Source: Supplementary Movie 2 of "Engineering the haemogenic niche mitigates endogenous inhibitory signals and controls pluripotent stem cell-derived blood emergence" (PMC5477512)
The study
The authors differentiate human pluripotent stem cells into haemogenic endothelial cells, the endothelial cells from which blood cells can form, and seed them on day 8 on micropatterned matrix islands of set diameter and spacing. They test how colony geometry affects what the cells do in culture.

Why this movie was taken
It is the live imaging of the large-colony pattern, 400-500 (400 µm colony diameter, 500 µm between colony centres); a companion movie shows 150-500. Cells were allowed to attach for 6-12 h, unattached cells were washed off, and the rest were kept in haematopoietic-inducing medium. One colony in a single greyscale transmitted-light view (caption: brightfield; methods: phase contrast), 10x objective. Methods give an image every 20 min for 5 days. PE-labelled anti-CD45 (a blood cell marker) was in the medium and fluorescence was taken every 2 h, but no colour shows in the first or last frame. No clock or scale bar is visible in them. The stem cell line is not stated for this movie.

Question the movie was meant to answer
How do the cells of a large patterned colony behave over time in this medium, and does this differ with position in the colony?

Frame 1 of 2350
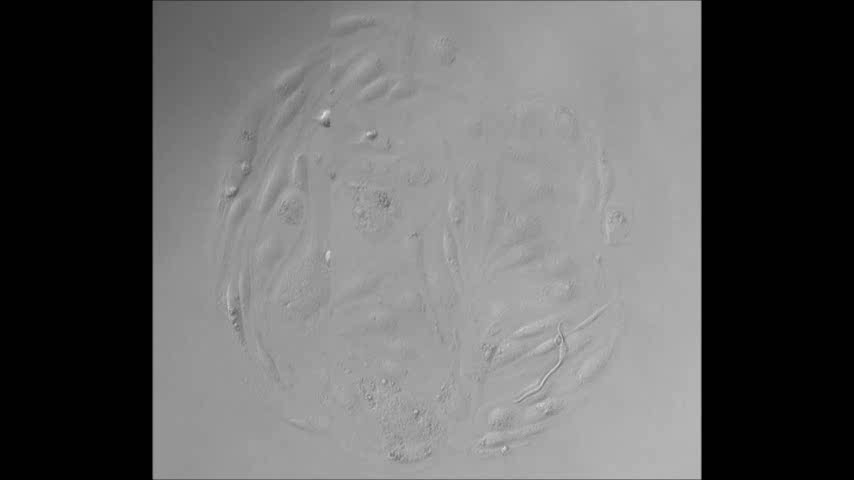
Haemogenic endothelial cells are flat, adherent endothelial cells that can leave the vessel-lining state and become blood. In embryos and other cultures, this endothelial-to-haematopoietic transition depends on RUNX1: cells loosen their junctions, round up, switch on CD45 and detach. Here, matrix adhesion confines the cells to a disc about 400 µm wide. Cells at the margin have a free border and anchor against the adhesive edge, whereas inner cells are surrounded by neighbours, so tension, crowding and local signals could differ with position. The experiment asks whether those differences shape what the cells do in haematopoietic medium.

At the start, the colony is an adherent, mostly flat sheet that already fills much of its island. Along one flank, spindle-shaped cells lie parallel to the curved margin, probably because their stress fibres and adhesions align with the boundary. On the opposite lower side, elongated cells run obliquely to the edge, so alignment is not uniform. Many inner cells are broad and thin with granular cytoplasm, giving little contrast. Only a few small, compact bright bodies sit on the sheet; these could be rounded, dividing or dying cells. There is no cluster of round cells, so nothing yet looks like blood formation. This transmitted-light view carries no fluorescence, so the cells' CD45 status cannot be read from it.

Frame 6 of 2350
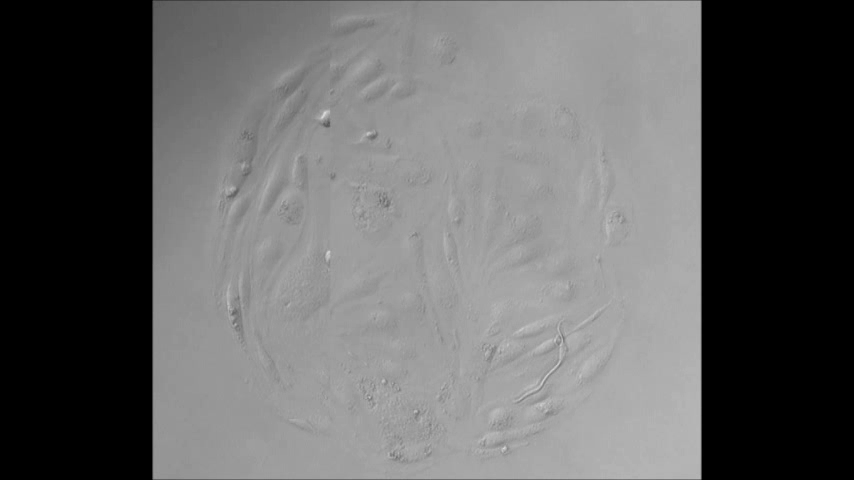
The colony has not changed, because this is the same exposure: each image is held for six frames, so frame 6 still shows the starting moment. The stillness of the cells says nothing about whether they are quiescent.

The clearer texture comes from the video compression settling, not from cells thickening, but it does refine the starting state. On the flank opposite the spindle cells, a thin cell also lies along the margin, so edge alignment is not limited to one side. Beside it, a cell packed with granules or vacuoles sits at the border; it could be stressed or still spreading, and one view cannot tell. The inner cells remain flat and spread, with no sign yet of the endothelial-to-haematopoietic transition.

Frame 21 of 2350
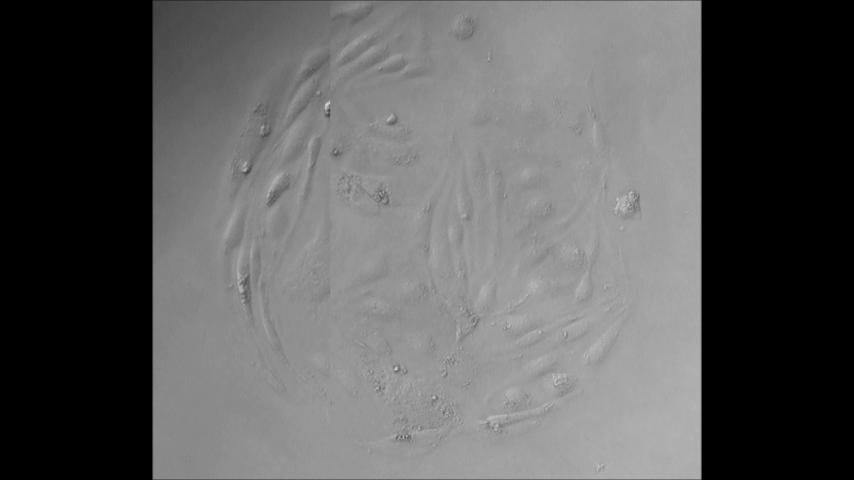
The sheet is actively remodelling without yet producing recognisable blood cells: individual cells change shape over roughly 40-60 minutes if images are 20 minutes apart. On the spindle-cell flank, a round, granular cell just inside the margin first pulls into a compact body with a trailing process, then becomes a spindle lying parallel to its neighbours. This is probably actomyosin-driven polarisation guided by neighbouring cells. In the middle of the colony, narrow cells become more distinct as a lengthwise band, so elongation is not confined to the margin.

The granule-filled cell at the opposite border draws in its thin skirt and becomes a compact, lumpy body, making spreading the weaker of the two earlier explanations. It could be dying or merely detaching; a lumpy surface alone does not indicate blood formation. The colony's overall displacement is nearly uniform and looks like stage drift, not collective migration. There is still no cluster of smooth, round cells and no visible CD45 signal.

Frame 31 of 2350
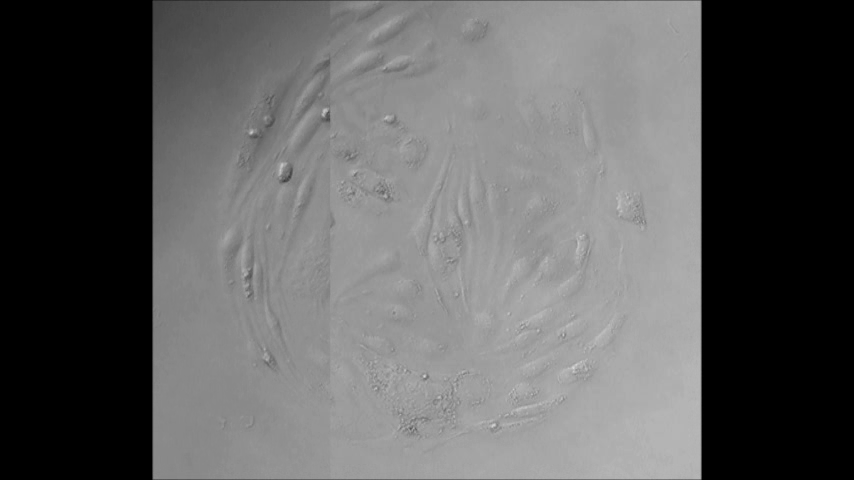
Cells within the sheet are moving along their aligned neighbours, and one is rounding up, so the colony is a mobile layer rather than a fixed one. A granule-rich cell at the base of the central band travels up between the narrow cells, then broadens around its granules. On the spindle-cell flank, a beaded, granular cell stretches along the margin; a granular body then appears farther along the edge, leaving a shorter piece behind. This could be one cell leaving another or a division. The aligned cells probably act as tracks.

Just inside that flank, a bean-shaped granular cell shortens to a pear and then to a small, smooth, sharply outlined sphere. It could be entering mitosis, detaching or beginning the endothelial-to-haematopoietic transition. Two daughters would indicate division, whereas lasting roundness with CD45 would indicate blood formation; no CD45 signal is visible.

The lumpy cell at the opposite border has flattened and spread again, so its contraction was reversible, weakening my earlier suggestion of death or detachment.

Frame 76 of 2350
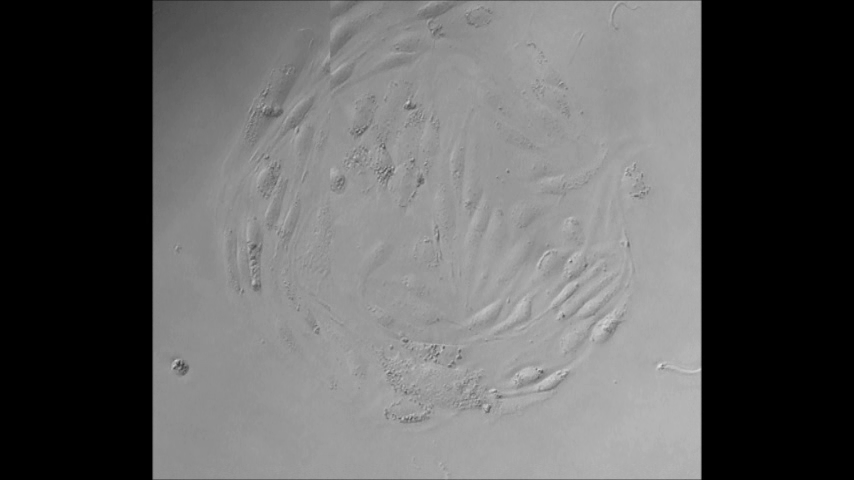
The colony's cells keep changing shape and neighbours, still without a recognisable endothelial-to-haematopoietic transition. The rounded cell inside the spindle-cell flank becomes a near-perfect sphere, narrows to a lens, and is replaced by a broad, granular cell, probably the same one re-spread. The sequence takes roughly two hours at 20 minutes per image. No pair of daughters is evident, so division is unsupported, and the loss of roundness argues against a lasting blood-cell transition.

The granule-rich cell leaves the central band and joins similar cells in the upper interior, where they form a loose group. Whether they share a fate or are simply vacuolated or stressed is unclear. On the opposite lower side, cells become plumper, parallel spindles fanning from the base of the central band, probably through contraction and contact alignment, though sharper focus may contribute.

A mottled, granular sphere about 15 µm across appears abruptly on the upper spindle-cell flank, lies lower along it in the next two images, and then rests outside the colony. If it is one body, it travels 80-100 µm between images, far faster than the crawling cells, so it is probably a loose cell or dead body rolling over the sheet. No cell is seen rounding into it, so it is not evidence that the colony has shed a cell.

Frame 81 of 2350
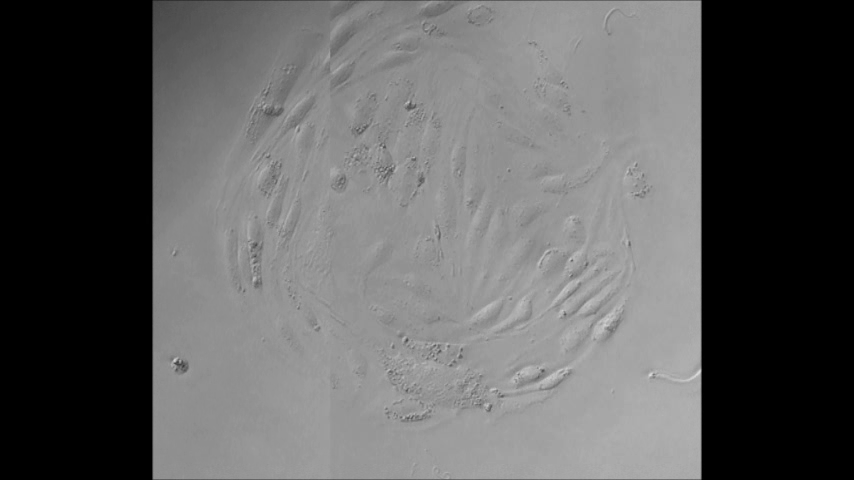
The colony stays adherent and holds its arrangement, with only minor shape adjustments over what is probably a single 20-minute step. The spindle cells keep their alignment along the flank, the granule-rich cells remain loosely grouped in the upper interior, and the fan of plump spindles on the opposite lower side is intact. Such persistence fits cells held by matrix adhesions and neighbour contacts, with cytoskeletal remodelling too slow to rearrange them in this time.

The dark granular sphere outside the colony barely moves, while loose fibres and a small speck off the island shift. It is therefore probably settled or weakly attached rather than freely floating, although this does not show whether it is alive. A small rounded, granular cell beside the upper interior group also persists, but an image seam cuts its edge, so its apparent roundness is weak evidence for the endothelial-to-haematopoietic transition. No CD45 signal is visible.

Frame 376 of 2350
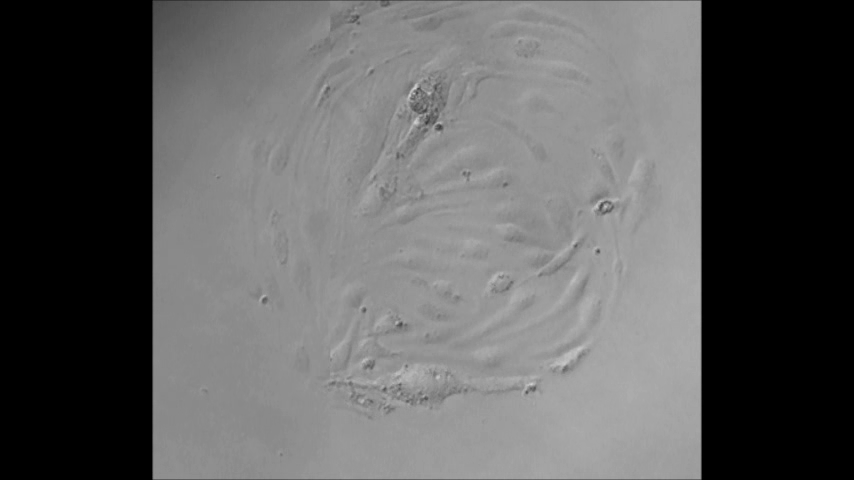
The large colony behaves like a fluid sheet held inside an adhesive boundary: over roughly 16 hours, its inner cells reorganise while it keeps its rounded outline. The central cells change from a lengthwise band to an oblique fan, then to arcs running across the colony. The sheet turns clockwise in this view at roughly 2° per hour, in every sector but unevenly, so this is a slow collective swirl, probably driven by crawling, neighbour alignment and confinement. At the lower margin, the large granular cell stretches into long, edge-following processes, consistent with tension between anchored ends.

The granule-rich interior cells pack together and flatten. One then draws into a teardrop and becomes a compact, lumpy body, ending against another granular cell. Its coarse surface and a small dark body nearby suggest stress or death, though detachment remains possible. On the opposite border, what is probably the earlier granule-filled cell shrinks and stays compact for several hours, so death or detachment is again plausible. Neither forms a cluster of smooth, round cells, so nothing here looks like blood formation.

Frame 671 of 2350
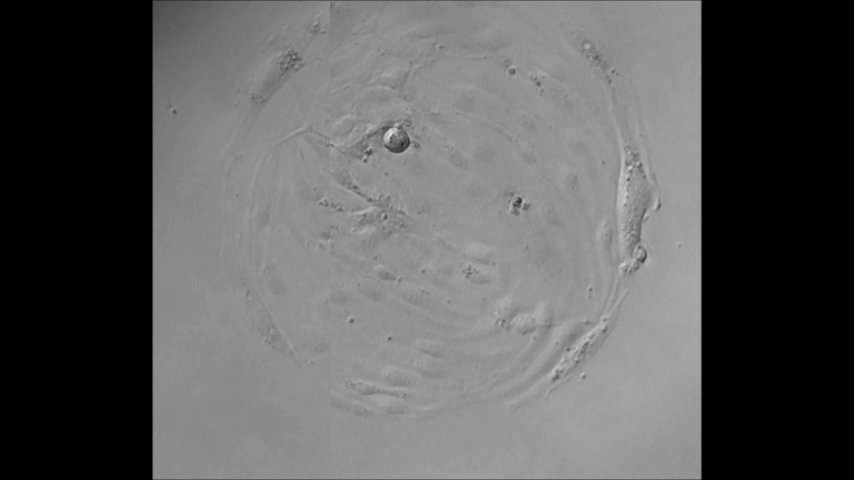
The colony keeps streaming inside its boundary, and its margin now acts as a migration track. Over roughly 16 hours, what is probably the same large granular cell crawls anticlockwise from the lower edge to the adjacent flank. It extends a long process along the rim, shortens as its body follows, then stretches out again, so the long processes I read as tension between anchored ends now look like migration. Inner cells drift the other way, mainly clockwise, so this rim cell crawls under its own power instead of being carried by the sheet. Lower cells curve with the rim, probably through contact guidance and confinement, while many inner cells flatten.

The compact cell near the opposite border briefly elongates, then breaks into a shrinking cluster of small bodies, which favours apoptosis. The upper granule-rich cell re-stretches into a plump spindle, then within about 40 minutes pulls into a coarse, lumpy ball. It becomes lobed and, over about four hours, smooths into one large sphere. No daughters appear: a paler body that rounds beside it flattens again within about two hours. The sphere therefore comes from one granule-rich cell. At about 30 µm across it is large for a newly formed blood cell, so detachment or slow death fits better than an endothelial-to-haematopoietic transition.

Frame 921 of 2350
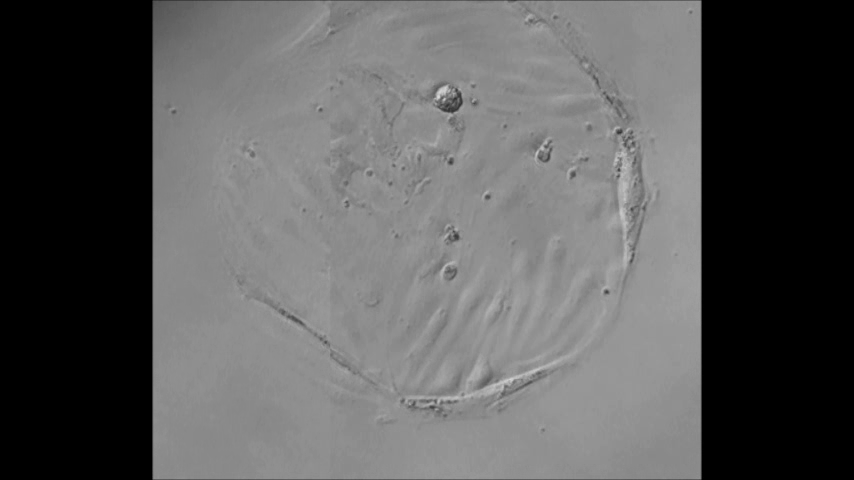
The interior turns as a coherent clockwise swirl while the rim comes under tension. Over roughly 14 hours, the sheet rotates at about 2-4° per hour, fastest near the centre and in the first half, and carries a small compact body from the flank to below the centre. Two granular rim cells travel toward the lower margin from opposite flanks, one with this flow and one against it, so rim migration is partly independent of the swirl. They then stretch into thin strands meeting at a corner, and part of the curved border straightens, probably because their actomyosin pulls against the matrix. Inner cells on one side turn from following the rim to pointing into it.

One of these rim cells probably passes through a sphere: on the upper flank a granular cell balls up, is a dark, mottled sphere for about an hour, and then a granular spindle lies in its place and crawls along the rim. Rounding is therefore reversible even when complete. The large interior sphere persists without daughters and becomes coarser, making division unlikely; a dying cell or early transition remains possible. Two flat, granular inner cells shrink to compact bodies, and a small body at the rim condenses to a dark dot, favouring death there.

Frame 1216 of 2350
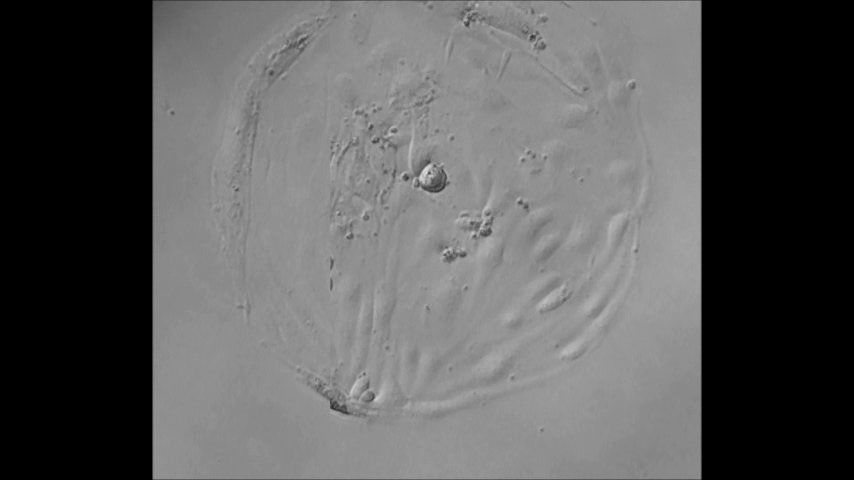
The sheet is still proliferating: two cells divide in this interval. In the lower interior, a spindle swells into a bright oval, then becomes two small round daughters in line with it, and both flatten back among their neighbours within about an hour. Later, a cell near one flank does the same. These brief, paired roundings set a standard for mitosis that the large sphere never meets. Meanwhile the clockwise turning stalls, and an uneven, weak anticlockwise drift follows.

Rim tension comes and goes over these roughly 16 hours. The straightened corner relaxes, another granular strand pulls the lower border straight for about three hours, and that border rounds out again. Granular cells still use the rim as a track, one stretching along a whole flank. Many inner spindles realign with the nearby margin.

A compact inner body sprouts small spheres, and two interior bodies end as clusters of beads, which strongly suggests apoptosis. The large sphere stays round, loses some surface coarseness and gains small buds; blebbing or early transition both fit. At the lower margin, plump spindle ends crowd against the rim and finish as two smooth ovals lying together. That could be division or simple crowding, so it does not show blood formation.

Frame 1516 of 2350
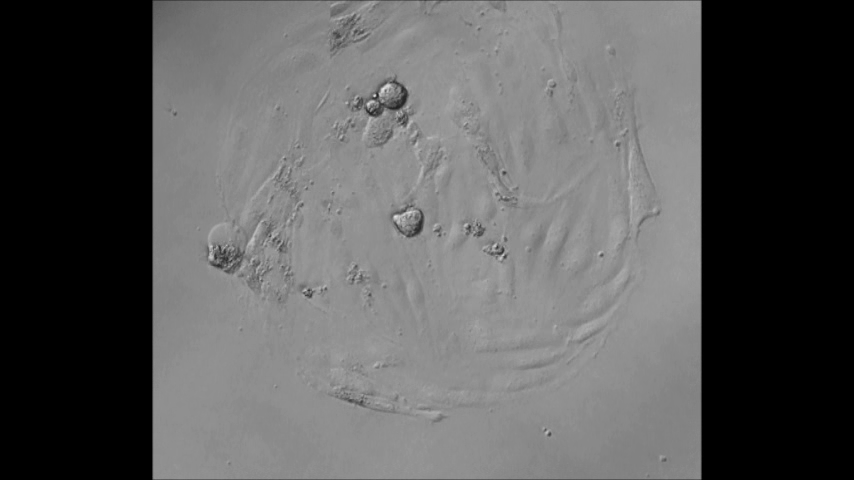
Cell death becomes more prominent while the flat cells keep dividing. Over roughly 16 hours, a granular flank cell contracts into a dark, lumpy ball within about 40 minutes, partly spreads again, then becomes a large sphere. It puts out several clear blebs, and one swells into a dome with the granules pushed to the other side. Such membrane ballooning suggests failing volume control, so this death looks more lytic than the earlier bead-forming ones. Bead clusters remain in the interior, so debris is not quickly cleared.

A second large round body comes from a granular cell crawling along the upper rim. It contracts, moves inward already trailing beads, and ends as a smoother sphere beside a smaller one. The original sphere becomes lobed, then smaller and angular, which favours slow death over early transition.

Two flat inner cells meanwhile round briefly, split into paired daughters and re-spread, one in the lower and one in the upper interior. The two smooth ovals at the lower margin give way to a single plump cell within about 40 minutes, then flatten.

For several hours, a taut strand again straightens the lower border while spindles stand against it; when the strand is gone, many curve along the rim. That supports rim tension steering their alignment. The sheet drifts unevenly anticlockwise.

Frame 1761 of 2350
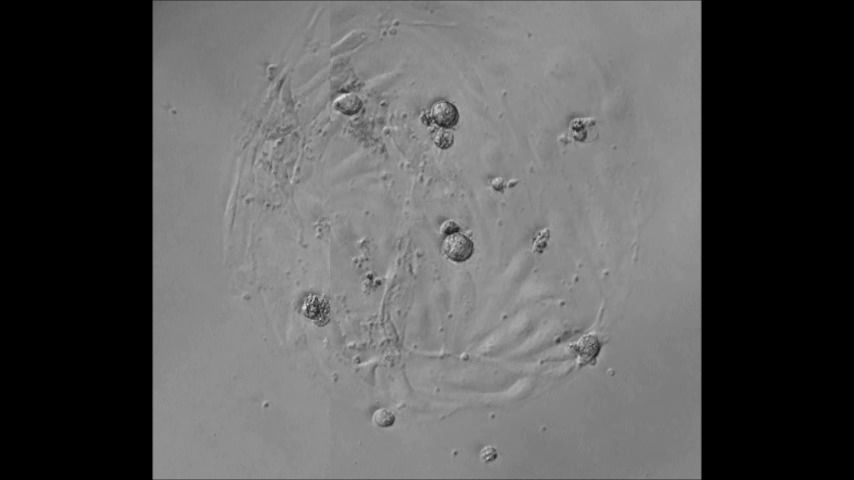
Rounding and death are now spreading through a colony whose flat sheet stays adherent and turns slowly anticlockwise, at roughly 1-2° per hour. Over roughly 14 hours, the ballooned rim cell loses its dome, becomes a granular sphere just outside the border, then crumbles into a coarse clump. The dome was therefore transient, but the collapse supports death. On the opposite side, a granular cell near the rim condenses into a dark body that later carries a clear bleb.

The large central sphere regains a full, round outline, so its angular shape was not the terminal shrinkage I inferred. It approaches the upper sphere, then separates, probably carried by the moving sheet beneath. Each ends beside a smaller sphere; blebbing or chance contact could explain that.

In the upper interior, what is probably one granular spindle shortens over about six hours into an oval, then a tailed teardrop, then a compact, smooth-edged body. Near the lower margin, two smaller spheres, about 17 µm across, appear. One frees itself from the tip of a strand, rolls over the sheet and ends at the border; the other lies against a rim cell, then settles outside and turns lumpy. These small, loose spheres are the closest match yet to emerging blood cells, but detachment before death fits too. Rounding is thus not restricted to one region.

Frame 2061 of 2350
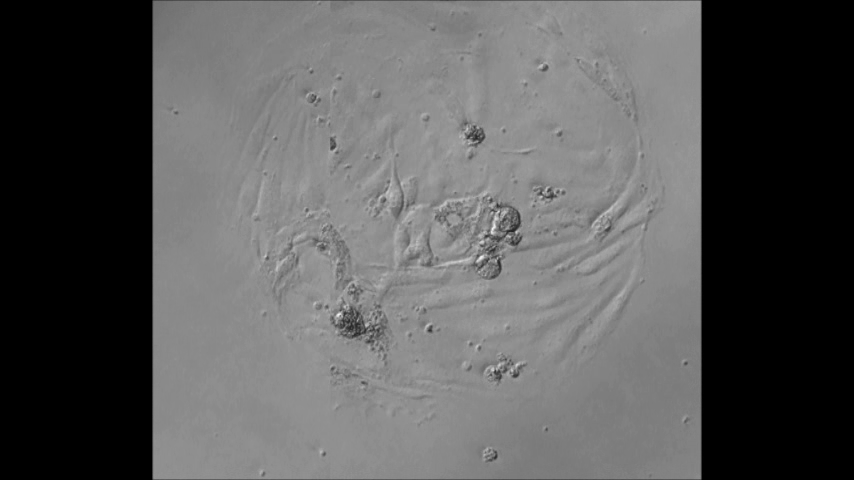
The colony's living sheet gathers its rounded cells and debris rather than shedding them. Over roughly 16 hours, the upper sphere is drawn toward the central one; both end clumped with smaller bodies on a flat, granular cell. They are probably carried by crawling, contracting cells beneath, and the anticlockwise flow strengthens around the centre in the second half. Nearby spindles turn from curving with the rim to running from the clump toward one flank, consistent with tension across the interior, though flow alone could align them. At the lower rim, a flat cell rounds, splits into two daughters and re-spreads, so division continues beside the death.

The smooth-edged oval in the upper interior first sits on a granular strand, then is lost among flat granular cells within about five hours; probable re-spreading weakens my early-transition reading. The small sphere at the lower margin does not multiply. It swells clear on one side, stays there for hours, and is joined by a bead cluster drifting in from beside it; the two travel on as one chain. Its swelling leans toward degeneration, but its fate is open. A coarse clump nearby briefly carries clear bubbles, then stays dark and lumpy. The two large spheres remain round, so their fate is open too.

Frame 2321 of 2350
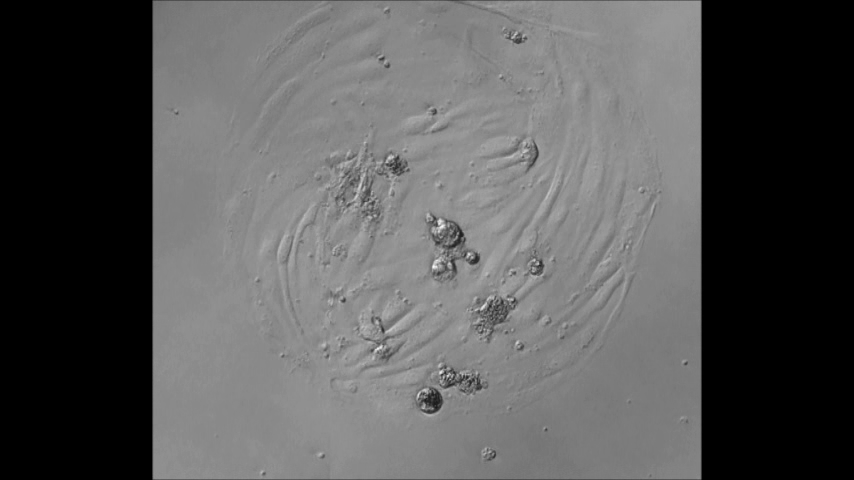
The colony now turns as a coherent anticlockwise swirl inside its adhesive disc, at roughly 2-3° per hour in the outer sheet over these roughly 14 hours. Debris marks the flow: bead clusters on one flank travel toward the upper margin, the upper clump drifts to the opposite flank, and what is probably the coarse lower clump follows the lower rim, then moves inward. The two large spheres stay together near the centre, and spindles end in long arcs around them. This is the opposite sense to the clockwise swirl I saw earlier, so the colony has no fixed handedness. In other confined epithelial and endothelial sheets, crawling cells that couple to neighbours produce such rotation (PMC4686989).

The lower clump briefly bulges past the border, then breaks into separate masses, supporting cell breakdown. Near them, a granular spindle lies along the rim; within about 40 minutes it draws into a coarse, bleb-bearing body and then a dark, sharply outlined sphere, about 30 µm across, probably the same cell rounded up. Mitosis or death remain possible, and its coarse, bubbling start does not resemble a smooth blood cell emerging. The large spheres look coarse and attached to smaller bodies, leaning toward death.

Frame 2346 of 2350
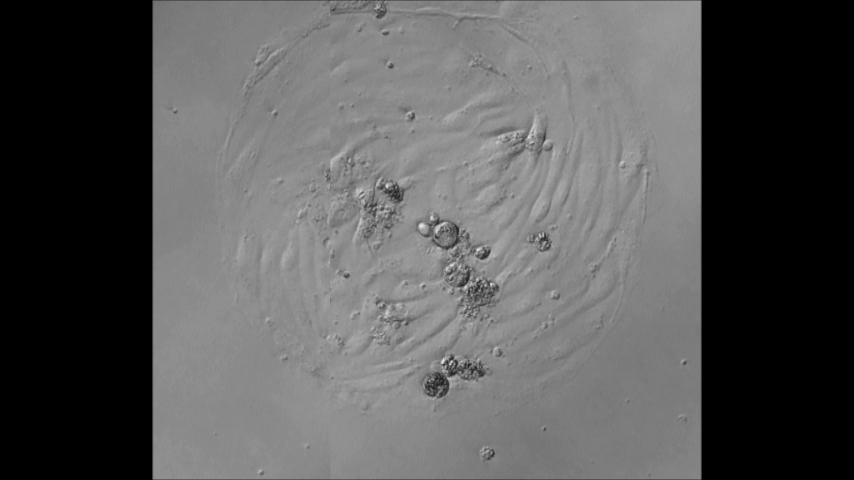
The anticlockwise swirl continues over roughly 80 minutes: debris moves across the top, down one flank and up the other. A bead cluster at the upper margin, probably the same one throughout, travels much farther than the rest, perhaps pulled by a rim strand. The inner clump reaches the lower large sphere, which fits the sheet gathering dead material toward the centre.

The upper large sphere becomes smoother as clear, rounded buds swell beside it. Membrane blebbing in a dying cell is likely, though separate small round cells are possible. The dark sphere at the lower rim stays single and coarsely granular, making mitosis less likely. In the lower interior, a folded cell collapses into thin granular patches, through re-spreading or breakdown, while a curved cell in the upper interior gives way to pointed granular processes, probably by re-spreading.

Near the movie's end, this large colony has made a motile, living sheet with rounding and death at both centre and rim. It has not built up a population of small, smooth, loose round cells, so its form gives little support for blood formation; CD45 itself cannot be judged, because this view carries no fluorescence.

